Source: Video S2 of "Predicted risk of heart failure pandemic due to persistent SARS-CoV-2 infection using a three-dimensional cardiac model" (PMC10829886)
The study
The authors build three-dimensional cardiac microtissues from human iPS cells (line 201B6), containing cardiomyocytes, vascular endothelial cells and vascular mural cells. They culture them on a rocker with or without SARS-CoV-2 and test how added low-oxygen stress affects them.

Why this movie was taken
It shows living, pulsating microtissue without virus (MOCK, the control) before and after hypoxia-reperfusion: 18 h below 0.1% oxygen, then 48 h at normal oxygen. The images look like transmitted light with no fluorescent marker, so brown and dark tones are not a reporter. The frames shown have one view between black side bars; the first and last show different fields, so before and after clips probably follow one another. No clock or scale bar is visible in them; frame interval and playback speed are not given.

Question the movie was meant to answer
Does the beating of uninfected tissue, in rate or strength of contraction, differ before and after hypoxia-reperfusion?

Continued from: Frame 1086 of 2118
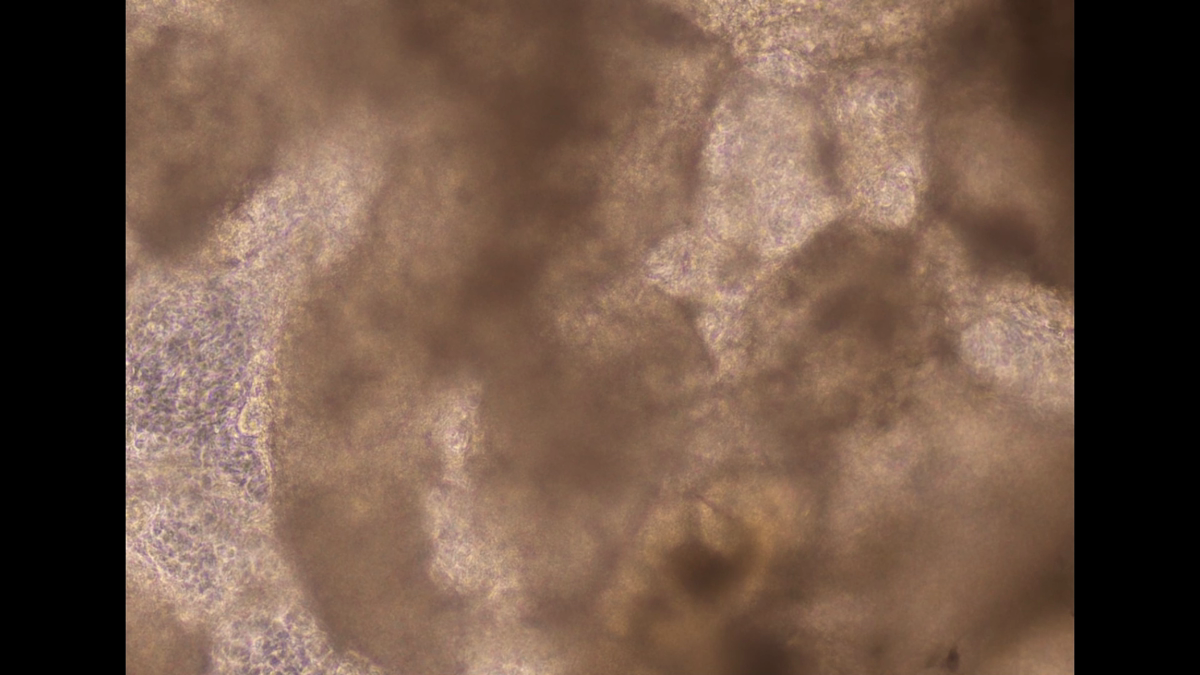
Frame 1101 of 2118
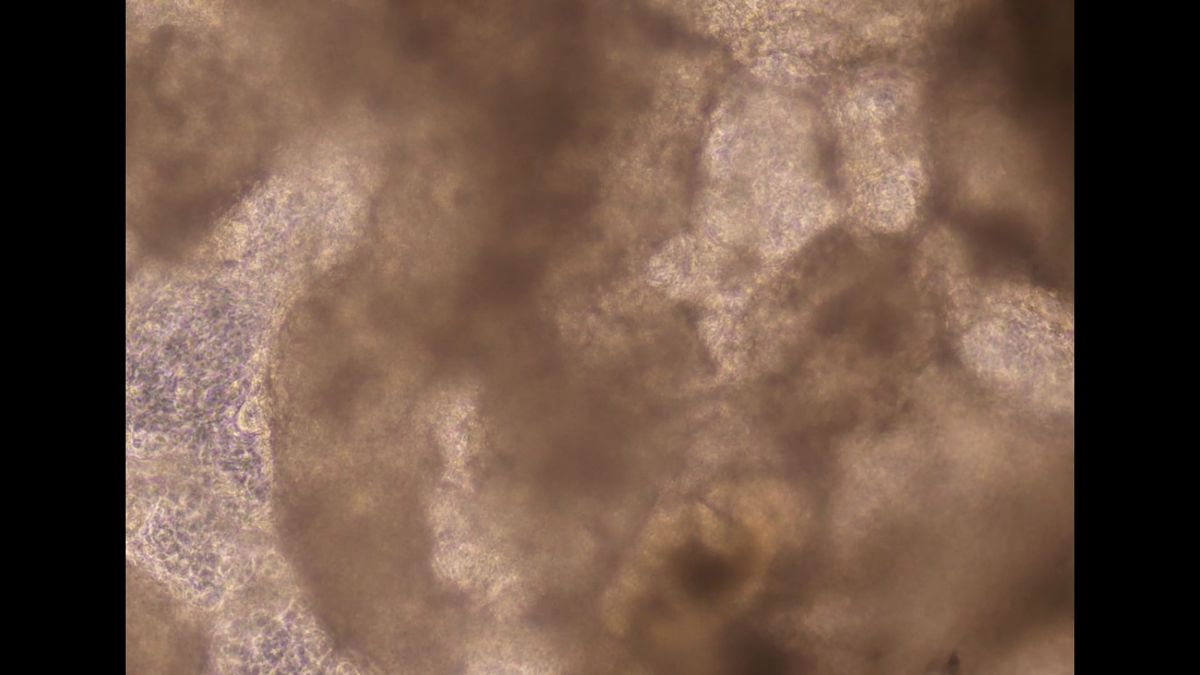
The cardiomyocytes contract again across the field, and this time the order is reversed. The mound and the sheet above it move first, from about frame 1089, and peak about 1097: the mound's shading has drawn into an oblique dark band and its lower features have travelled about 1% of the field's width. The fold's border and the cell mosaic follow roughly four frames later and are still strongly deformed at the end, when the mound has already released nearly half its displacement.

In the previous beat the mosaic led by more than ten frames; here it trails. A single fixed pacemaker would give one order, so excitation probably starts at different places in different beats, with several groups of cardiomyocytes able to fire first. The beat still reaches both regions each time, which fits gap-junction coupling, though mechanical pull on the mosaic could add to its movement. The peak comes 260 frames after the previous one, so baseline rhythm is slow and uneven.

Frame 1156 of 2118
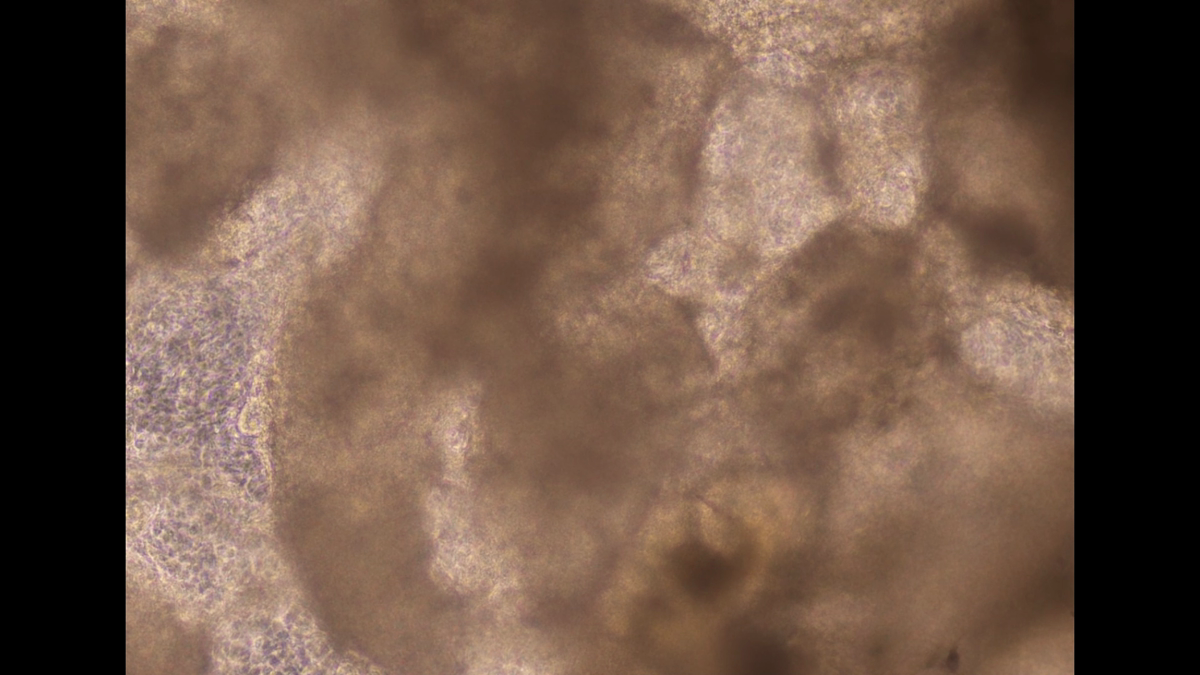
The cardiomyocytes relax, and the regions let go in the order in which they contracted. The mound and the sheet above it are mostly back by frame 1105, while the curved fold's border and the cell mosaic, which started later, need about four frames more. By 1109 all are near rest, and a slight residual displacement of the mound and sheet fades slowly after that. The upper mosaic again resolves into separate cells and the lower patch loses its crispness.

Late relaxation following late contraction suggests that the mosaic side ran its own delayed twitch, and was not simply dragged by the mound. The main rise and fall take about equally long, roughly a dozen frames each, so only the final tail is distinctly slow. That tail fits late calcium removal or viscous recoil of matrix and passive cells.

The return to the same shape as after earlier beats argues against residual contracture at baseline. The quiet stretch is the start of another long diastolic pause.

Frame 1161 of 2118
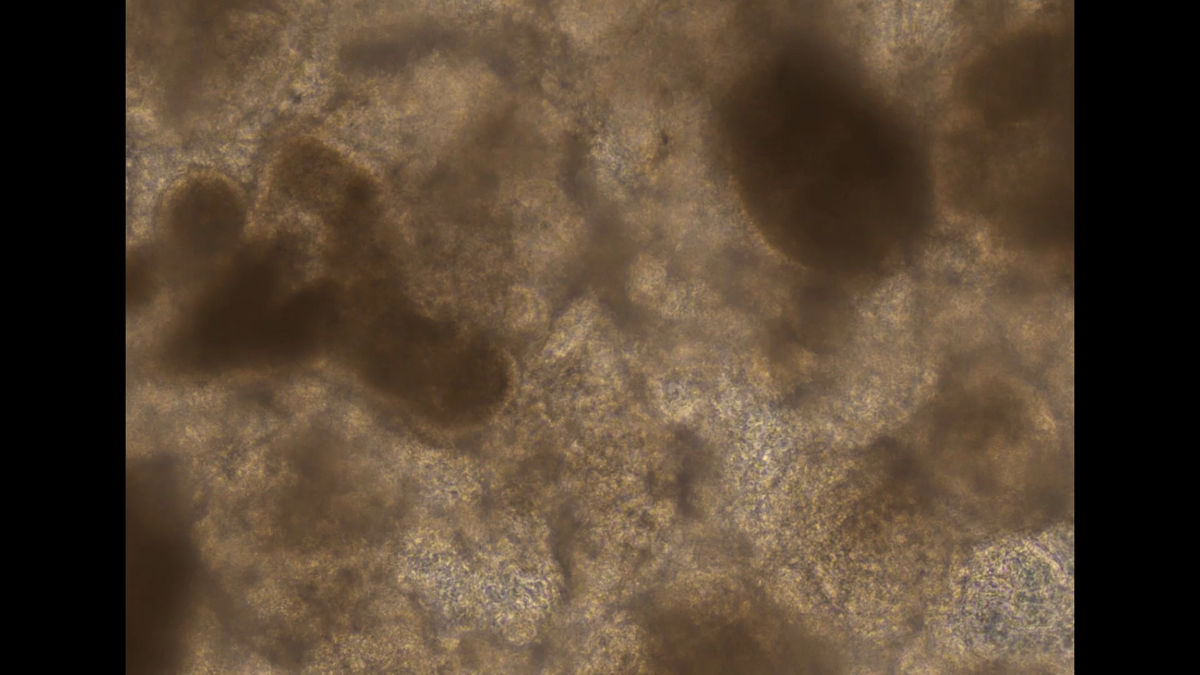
The movie now leaves the baseline tissue for a different microtissue field, most likely the uninfected sample after 18 h of hypoxia and 48 h of reoxygenation, though no caption confirms this yet. Every landmark is replaced within three frames, far too fast for remodelling, so this is a cut and not a response.

Here the cells form compact, opaque masses, one a smooth-edged ovoid and another lobed, set in a thinner, granular sheet that remains continuous, without wide bare gaps. The masses are probably thick cell aggregates. Hypoxic injury can make cells round up, condense or die, and reoxygenation can add oxidative stress and calcium overload, but a different field or thickness could look the same, so the contrast with baseline cannot be credited to treatment.

Surviving cardiomyocytes should have regained ATP for cross-bridge cycling and calcium reuptake. Whether they still beat is not yet visible; displacement of the masses' borders or the sheet between them would show it.

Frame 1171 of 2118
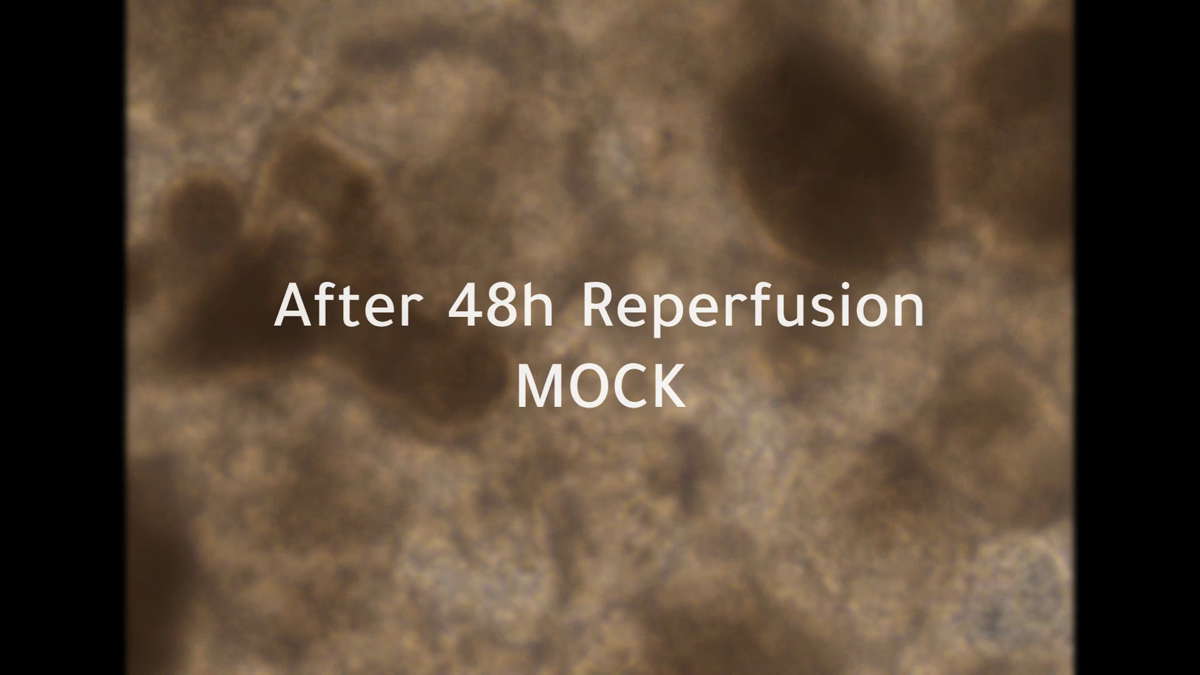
The surviving uninfected tissue is now confirmed to be in the post-stress state: the caption "After 48h Reperfusion MOCK" settles the condition inferred at the cut. Its cells have had two days of normal oxygen, so what remains should reflect lasting recovery or injury rather than the first burst of reoxygenation stress. The smooth ovoid, the lobed mass and the thin sheet between them stay connected, with no detachment.

The clip probably opens in the middle of a contraction. While the caption rises, the ovoid swings away from the lobed mass by a fraction of a percent of the field's width, the lobed mass moves less, and the thin patch at the far edge of the sheet shifts at right angles to it. Blur would soften these borders without carrying them in different directions, and a stage shift would carry all alike. If this is a beat, some cardiomyocytes still release calcium and cycle cross-bridges, which needs ATP. It must recur to be certain, and the different field will limit comparison with baseline.

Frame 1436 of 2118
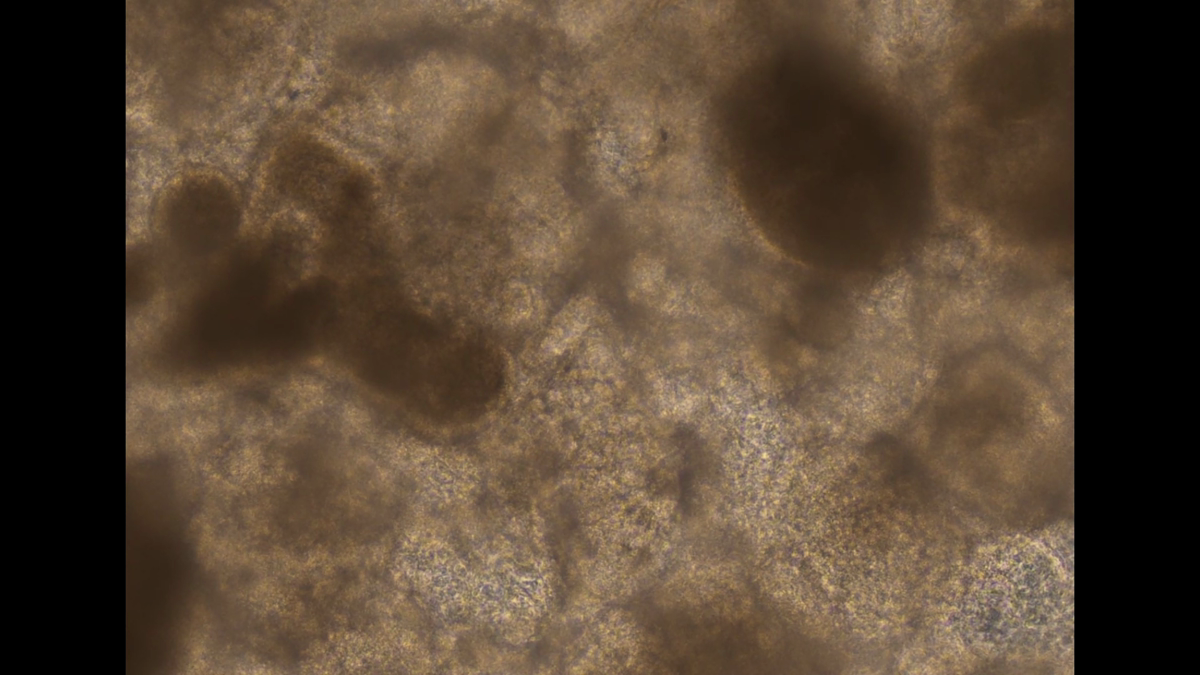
The post-reperfusion tissue beats regularly. Four contractions occur in this interval, two under the fading caption and two in clear view, peaking near frames 1221, 1281, 1345 and 1409, about 63 frames apart. In each, the ovoid, the tip of the lobed mass, the pale wedge of thin sheet and the granular sheet around them are displaced by roughly 0.4% of the field's width and then return. The tissue is at rest again at the end.

Baseline beats came 260 to 380 frames apart, so this field fires about five times as often, if both clips play at the same speed. Faster playback alone would also have shortened the twitch, yet each contraction lasts somewhat longer here, about 19 frames at half height against 14. Excitation-contraction coupling therefore works two days after hypoxia, with calcium released and removed on every cycle.

Faster firing could follow from stress-altered pacemaking, from partly depolarised cells, or from a field nearer a fast pacemaker. Full return after each beat argues against contracture.

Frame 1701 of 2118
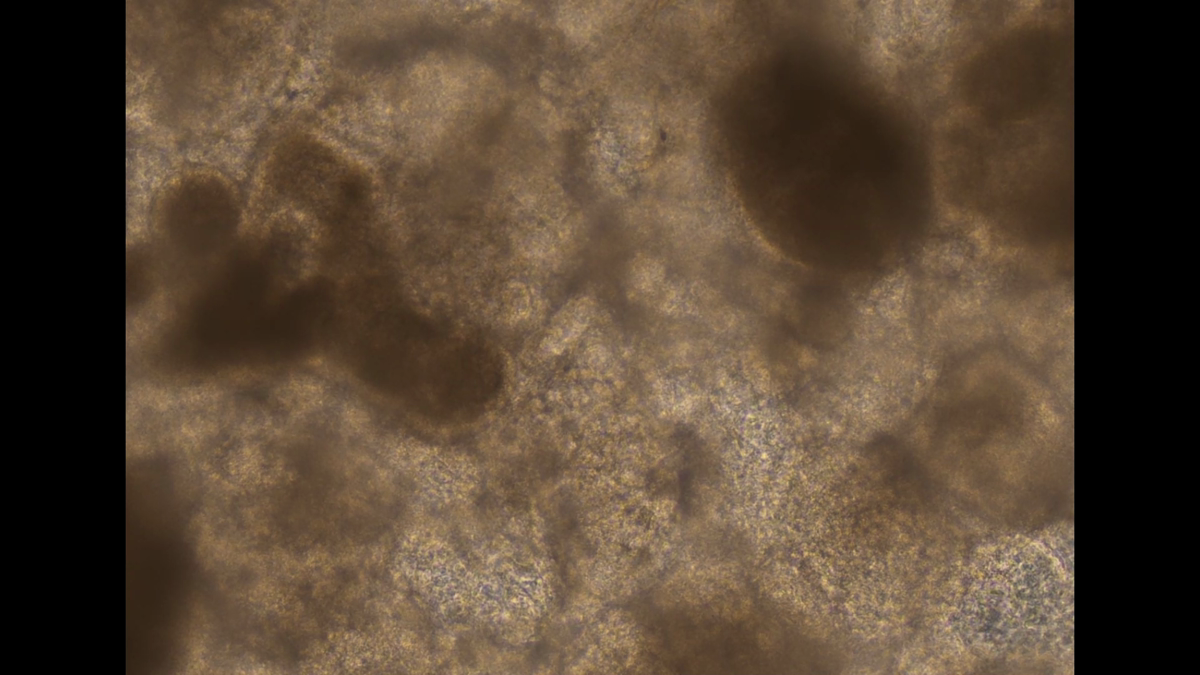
The post-reperfusion tissue keeps beating at the same steady pace, with four more contractions peaking near frames 1470, 1533, 1597 and 1661, and is at rest again at the end. Intervals stay close to 63 frames and displacement hardly changes from beat to beat, so firing here is more regular as well as faster than at baseline.

Each beat has two phases. First the ovoid, the lobed mass's tip, the pale wedge and much of the sheet move together in one direction. Within about 10 frames they swing nearly at right angles, the ovoid and the lobed tip away from the small rounded body, while a thin patch at the far edge of the sheet overshoots its resting place in the other direction. All then drift back. Such a loop is hard to get from one group shortening and recoiling. It suggests that cardiomyocytes in different places, some probably outside the view, pull in sequence as excitation spreads.

Nothing here shows stunning, in which contraction weakens after reoxygenation, though displacement is not force.

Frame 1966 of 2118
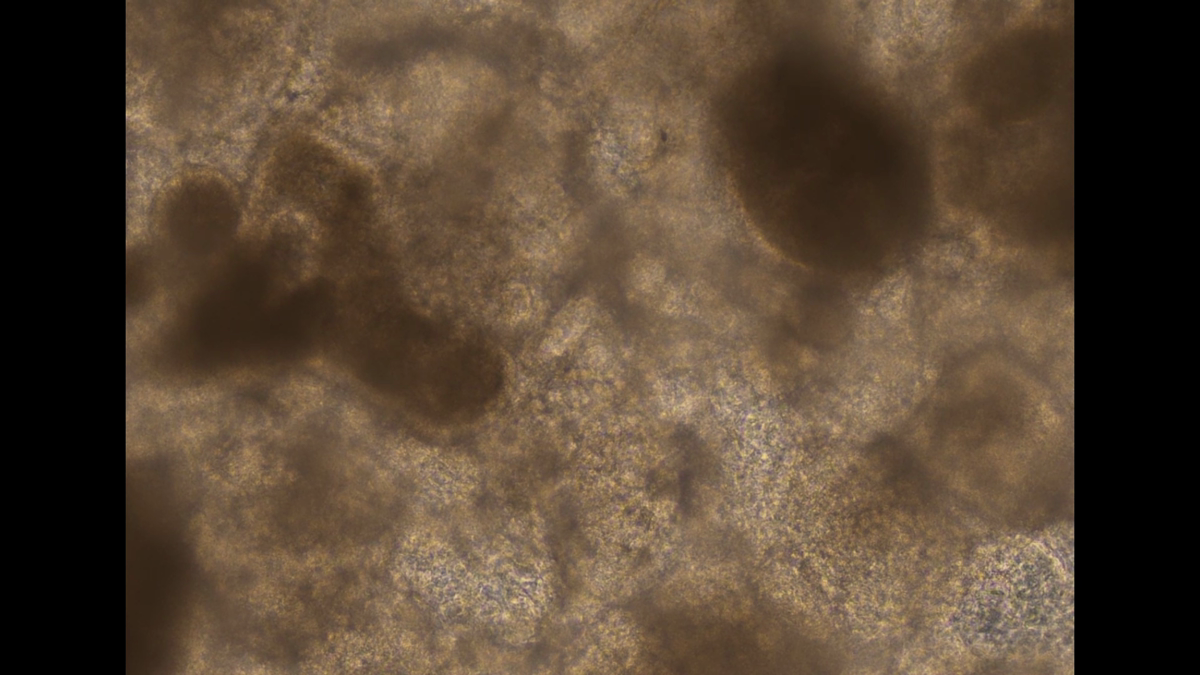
The post-reperfusion cardiomyocytes contract four more times, near frames 1725, 1785, 1849 and 1913, and another beat is starting as the interval ends. Each repeats the same two-phase movement of the ovoid, the lobed mass and the granular sheet, and the ovoid's travel differs by less than a tenth between beats, so the tissue is neither tiring nor drawing up progressively.

Movement is shared but uneven. The small rounded body beside the lobed mass travels less than half as far as the lobed tip and peaks several frames later, while the far patch overshoots, so stage movement cannot explain it. A much smaller stir in the thin sheet beyond the lobed mass precedes each beat by about 20 frames. It may be a local group firing early, perhaps near the pacemaker, or a weakly coupled group on its own schedule that keeps step.

Steady beats require repeated calcium release, cross-bridge cycling and calcium reuptake, all dependent on ATP. Energy supply and excitation-contraction coupling are therefore sufficient in at least part of this tissue two days after hypoxia.

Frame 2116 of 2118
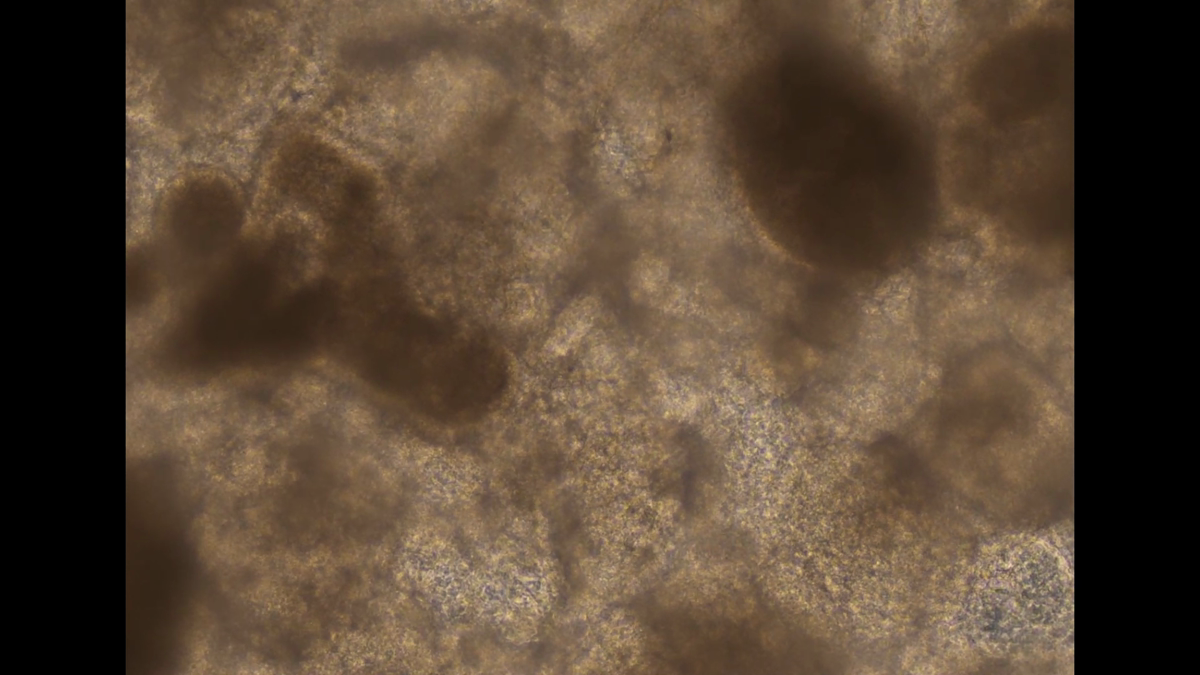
The post-reperfusion cardiomyocytes contract three more times, near frames 1977, 2041 and 2105, with the last still relaxing as the movie ends. The ovoid, the tip of the lobed mass and the pale wedge move together and then swing sideways as in every earlier beat, with the shadowed body below the ovoid carried along. Between beats the tissue returns to the same resting shape. At the very end the first phase of the last beat has passed and the ovoid is still displaced sideways.

Fifteen beats have now peaked since the caption appeared, with intervals close to 63 frames throughout. One dominant pacemaker probably drives this field, whereas baseline beats were sparse and changed their order of spread. The dissimilar travel of neighbouring bodies continues to rule out stage movement.

Uninfected tissue thus beats both before and after hypoxia-reperfusion, with typical displacement similar in the two clips. Its rate appears about fivefold higher afterward, although different fields and unstated playback speed mean the stress cannot be named as the cause.

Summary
Cardiomyocytes in this unlabelled, uninfected microtissue beat spontaneously before and after hypoxia-reperfusion. In such tissue, gap junctions generally spread excitation, calcium release drives shortening, and calcium reuptake permits elastic recoil; none of these steps is imaged directly.

At baseline (frames 1–1157) beats are sparse: they peak near frames 113 (as the caption fades), 493, 837 and 1097. Each moves nearly the whole field, the dense mound most, for about 14 frames at half height, with full return and a long rest between.

A cut near frame 1161 leads to a different field, captioned as after 48 h reperfusion. Its opaque masses and granular sheet beat regularly, with fifteen peaks from about frame 1221 to 2105, one every 63 frames or so, each lasting about 19 frames at half height. Neither clip shows progressive shortening, contracture or detachment.

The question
The movie answers in part. Rate differs: peaks are 380, 344 and 260 frames apart before and about 63 after, roughly a fivefold increase. Playback speed is not stated, but simply faster playback would shorten the twitch, and it is longer; the share of time spent contracted rises from about 4% to 30%. Strength, judged by displacement, shows no clear loss: the typical point moves about 0.4% of the frame's width in both clips, though the most mobile parts move further before. Displacement is not force, and different fields and thicknesses prevent a strict comparison. One movie per condition cannot show that hypoxia-reperfusion caused the faster rate. In other iPS-derived cardiomyocytes, hypoxia slowed beating and reoxygenation restored much of it (PMC9792238). In the companion movie of infected tissue, beats are about 165 frames apart before and 148 after, while typical displacement falls about fivefold, a loss the uninfected tissue does not show.

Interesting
1. Baseline beats do not always spread in the same order. The cell mosaic beside the curved fold led the mound by more than ten frames near 837, and probably near 113; they moved almost together near 493, and the mosaic trailed near 1097. Several competing pacemaker groups, or a poorly coupled local group, could do this. Confidence is high for the timing, low for the cause. Voltage or calcium mapping, with partial gap-junction block, would separate them.

2. Firing is faster and steadier after reperfusion. Partial depolarisation, altered pacemaker current, catecholamine-like signalling or merely a different region could explain it. Confidence is high for the difference between clips, low for a treatment effect. Following one field through stress beside a normoxic time control, with pacemaker-current block, would test these. Pacing both at one rate would also allow a fairer comparison of strength, since similar microtissues showed no positive force-frequency relation (PMC7645446).

3. After reperfusion each beat moves the masses first one way, then nearly at right angles, and a small stir in the thin sheet precedes it by about 20 frames. Sequential pull by separate cardiomyocyte groups, or passive swinging of thick masses on their attachments, could produce the loop. Confidence is high for the motion, low for its origin. Calcium imaging over a wider field, then myosin inhibition, could show whether activation itself is sequential.

